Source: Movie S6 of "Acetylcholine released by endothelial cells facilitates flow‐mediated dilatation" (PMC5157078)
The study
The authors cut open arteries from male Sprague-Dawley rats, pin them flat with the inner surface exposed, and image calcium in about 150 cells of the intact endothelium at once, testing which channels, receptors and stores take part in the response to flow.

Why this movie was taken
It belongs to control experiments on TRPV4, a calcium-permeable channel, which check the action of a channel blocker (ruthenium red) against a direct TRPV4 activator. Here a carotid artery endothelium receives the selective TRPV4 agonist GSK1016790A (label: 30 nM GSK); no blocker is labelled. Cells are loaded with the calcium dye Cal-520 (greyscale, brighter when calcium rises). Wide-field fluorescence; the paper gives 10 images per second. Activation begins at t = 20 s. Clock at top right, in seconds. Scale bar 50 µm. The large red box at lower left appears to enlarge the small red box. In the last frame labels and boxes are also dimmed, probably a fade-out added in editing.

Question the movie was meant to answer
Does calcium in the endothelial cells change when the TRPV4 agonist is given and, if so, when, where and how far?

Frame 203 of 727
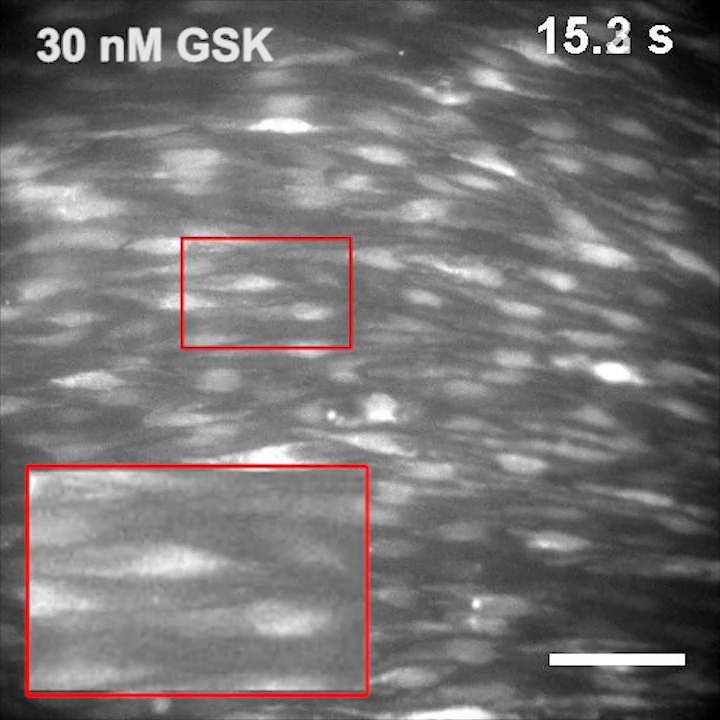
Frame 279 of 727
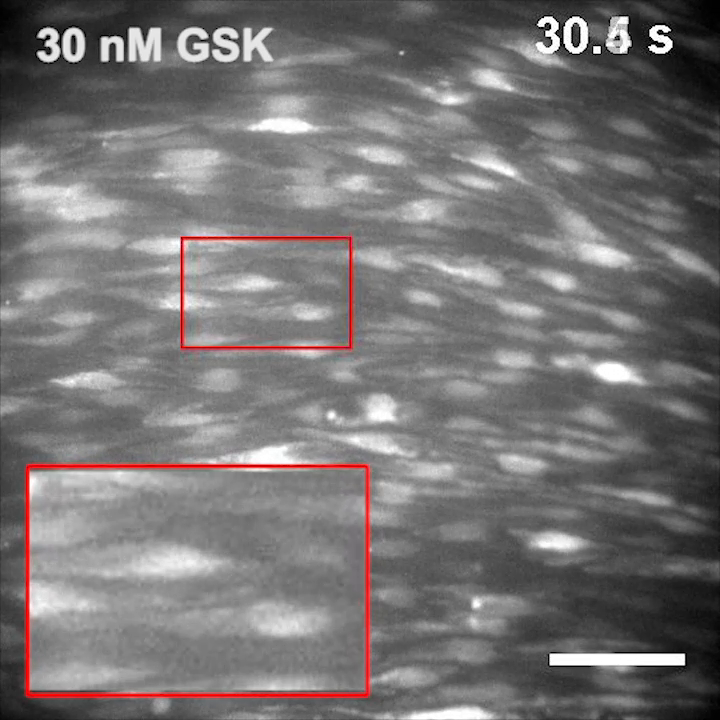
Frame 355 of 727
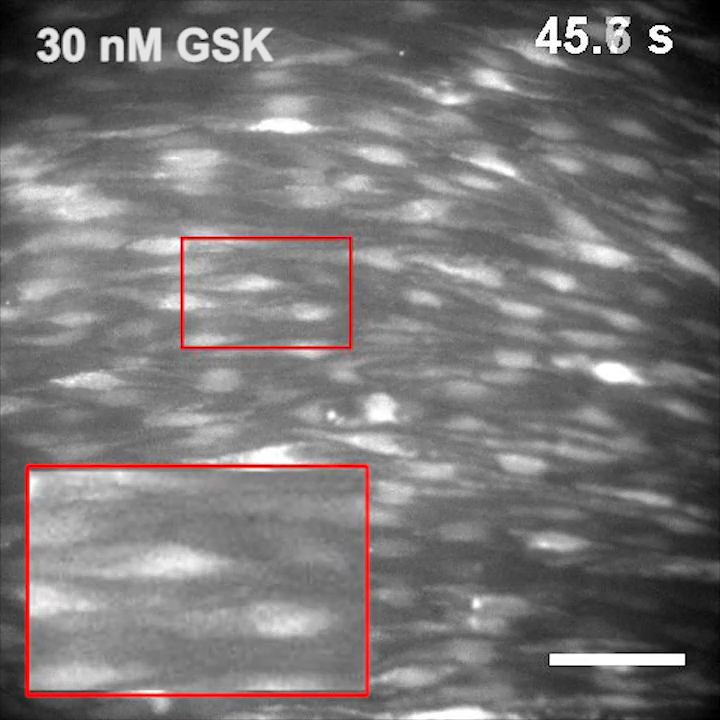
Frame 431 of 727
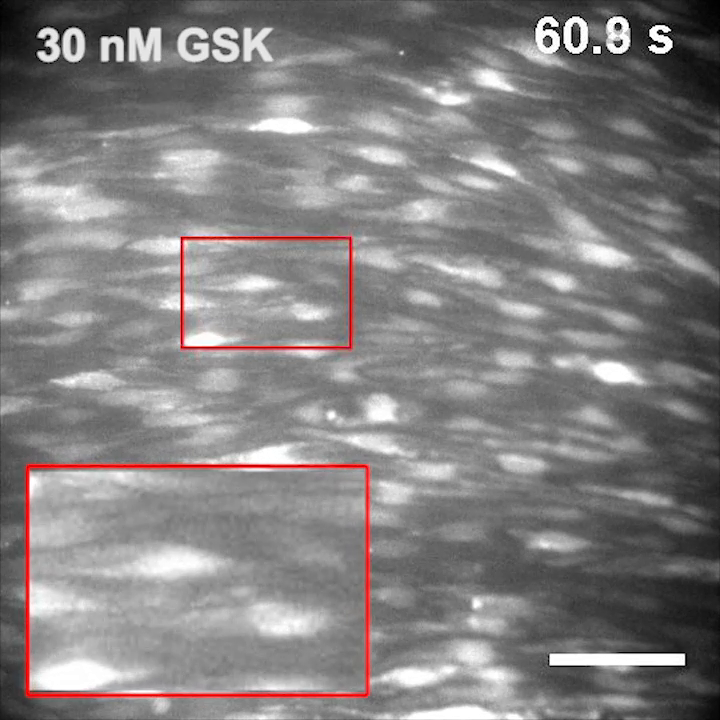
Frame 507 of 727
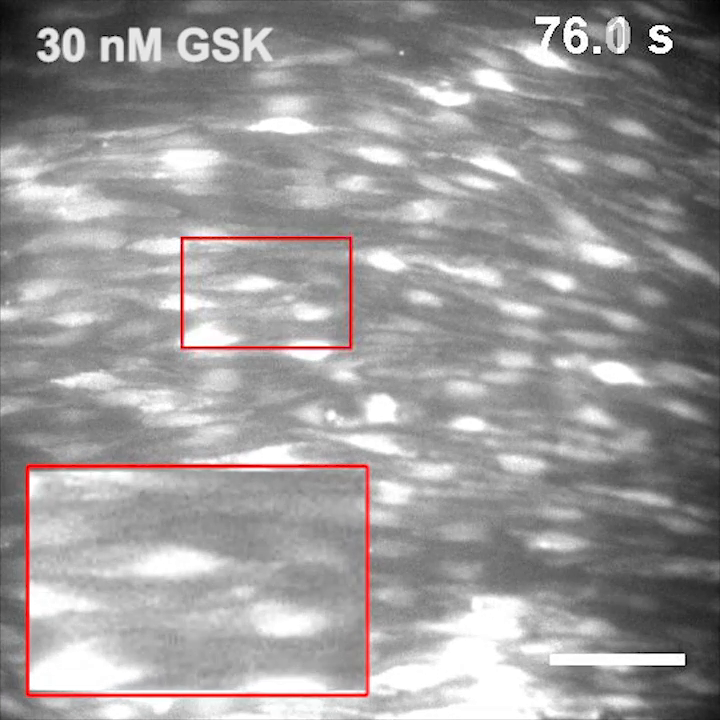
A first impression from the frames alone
The two places active before the agonist may be where later sustained clusters start. Seen: before activation at 20 s only two places were noted as active. A cell left of the scale bar gave a faint rise near 6 s, and a small mid-right cell began a transient near 15 s. The first sustained group then formed left of the scale bar from about 52 s, and a separate cluster lit up at mid-right from about 94 s, where patchy brightening was already present near 79-82 s. Inference: spontaneous activity may mark patches with higher store excitability, resting IP3 or TRPV4 activity, so a uniform drug would recruit the layer from sites that already exist. With only two sites this may be coincidence, and I cannot confirm that the same cells are involved.

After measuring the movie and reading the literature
Early calcium flickers rarely mark later clusters
In this piece of artery lining, three places flickered around or before the start of a channel-opening drug; only one of the three lay where the first lasting calcium rise formed, and the strongest flicker was in a cell that later responded no earlier than average.

The first reader asked whether the few endothelial cells that flicker before a TRPV4 agonist mark where the layer later gives way to sustained calcium. The decisive tests, minutes of baseline and repeated agonist in one field, cannot be run on these movies. The test that can be run came out against a general rule: 1 of 3 baseline-active sites started early.

The flickers are real. A cell left of the scale bar brightened by about 6% at 6 s and a mid-right cell by about 32% at 17 s. A third site at upper centre, missed by the reader, began at about 19 s. They are compact, cell-shaped and not explained by drift.

The cell or pair left of the scale bar fired again at about 40 s and was sustained from 50 s, when the median cell needed 67.6 s. It is the strongest local leader in the field. The mid-right cell, with much the largest baseline event, recovered and then rose with the crowd at 67.2 s; two spots nearby led it. The upper site was late, at the 87th percentile. Neither stood out from its surroundings once blur was subtracted. The '94 s cluster' at mid-right is mostly a field-wide ramp reaching the display ceiling.

As a set, the three sites rank like random cells (p 0.30-0.52), although the best one alone has p 0.02-0.03, uncorrected for selection by eye. Of 8 cells with clear transients at 20-42 s, 2 were very early and 6 ranked 38-87%. Their steepest rise stays slightly earlier than that of other cells even after the transients are left out (81.6 against 85.6 s), which I have not tested for significance. So a weak link is not excluded.

The other agonist movie shows one pre-drug event. That place was lively early in the drug, but its first large wave came at an ordinary time. The flow movies opened have too little baseline.

The source paper put the same question for flow: Fig. 8 and the text report partial overlap, most waves starting elsewhere. For the agonist, Fig. 11G-H and the text give traces, responding fraction and the order of events, not a map. A later paper from the laboratory describes the same sequence of heterogeneous TRPV4 responses.

My reading, for this one field: rare spontaneous transients, with one coincidence or one unusually excitable cell or pair. Mechanisms through stores, IP3 or resting TRPV4 activity are untested.

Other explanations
1. Spontaneous activity marks excitable patches that seed recruitment generally (about 12%). For: bottom site 1st percentile; S7 early activity at the 96th percentile. Against: 2 of 3 S6 sites fail, S7 first-wave time ordinary, distance unrelated to latency.
2. A property of the bottom cell or pair only; compatible with the main answer (about 35%). For: spots at 6 s and 40 s overlap, then it leads. Against: centres differ by about 18 px and wide-field blur prevents proof of one cell.
3. The bottom lead reflects drug wash-in or a field-edge gradient (about 20%). For: onset earlier towards bottom and right (rho y -0.19, rho x -0.43 at +25%). Against: y trend weak (rho -0.10 at +15%, not significant), another early group at upper right, and the local lead survives ring subtraction.
4. The '94 s mid-right cluster' is mostly a field-wide ramp reaching the 8-bit ceiling (about 85% for that part). For: median onset 67.6 s, no local lead. Against: some nearby cells do brighten locally at 72-80 s, but not the baseline-active one.
5. Baseline events are noise (<2% for mid-right, z about 95; about 5% for the two faint ones). Against: compact cell-shaped patches of 264-1514 px.

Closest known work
Nearest: PMC5157078 (source, opened). Same question, spontaneous sites against response origins in the same preparation, answered for flow with partial overlap. Left over here: the agonist instead of flow, with 1 of 3 sites agreeing, too few to count as a new result.
PMC6692577 (opened, same laboratory): GSK 20 nM, mesenteric; heterogeneous local spikes, slow global rise, then waves; summary parameters reproducible on repeat. No baseline-site versus latency map in the passages read.
PMC4836367 (opened): clusters of similarly ACh-sensitive cells, repeatable wave patterns; spontaneous transients in 0.97% of cells stayed confined. Differs in agonist and no link to spontaneous events in the passages read.
PMC7139994 (opened): basal and ACh-evoked sites in mouse carotid with and without endothelial TRPV4. PMC9040708 (opened): TRPV4 stimulation enlarges signals in human arteries. Neither tests site-by-site prediction in the passages read.

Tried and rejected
Measurements that went against my reading, and why I did not rely on them:
 - The 8 cells with an early transient had an earlier steepest slope (46.6 against 85.6 s). That window includes the transients themselves; counted from 45 s the medians are 81.6 and 85.6 s, and from 50 s 81.6 and 89.2 s: a small residual lead, in two cells mainly (54.4 and 57.6 s). I have not tested its significance.
 - Early-transient amplitude against onset: rho -0.36 and -0.33. Confounded, as the slow ramp already contributes by 42 s.
 - Baseline maximum against onset: rho -0.27 and -0.30. Ratio noise is larger in dim cells, F0 itself correlates with ratio onset (rho 0.49-0.52), and the sign flips with steepest slope (+0.21).
 - Best-of-three p = 0.017-0.034: kept as a real point against, but selected by eye.
 - S7 site activity 96th percentile: one site, and not confirmed by first-wave time.
Other: the nearest segmented cell to the upper site was 37 px off, so the site itself was re-measured. S8 'baseline sites' lay largely on fading title text and were discarded. Cells hidden by the inset, labels and scale bar could not be tested.

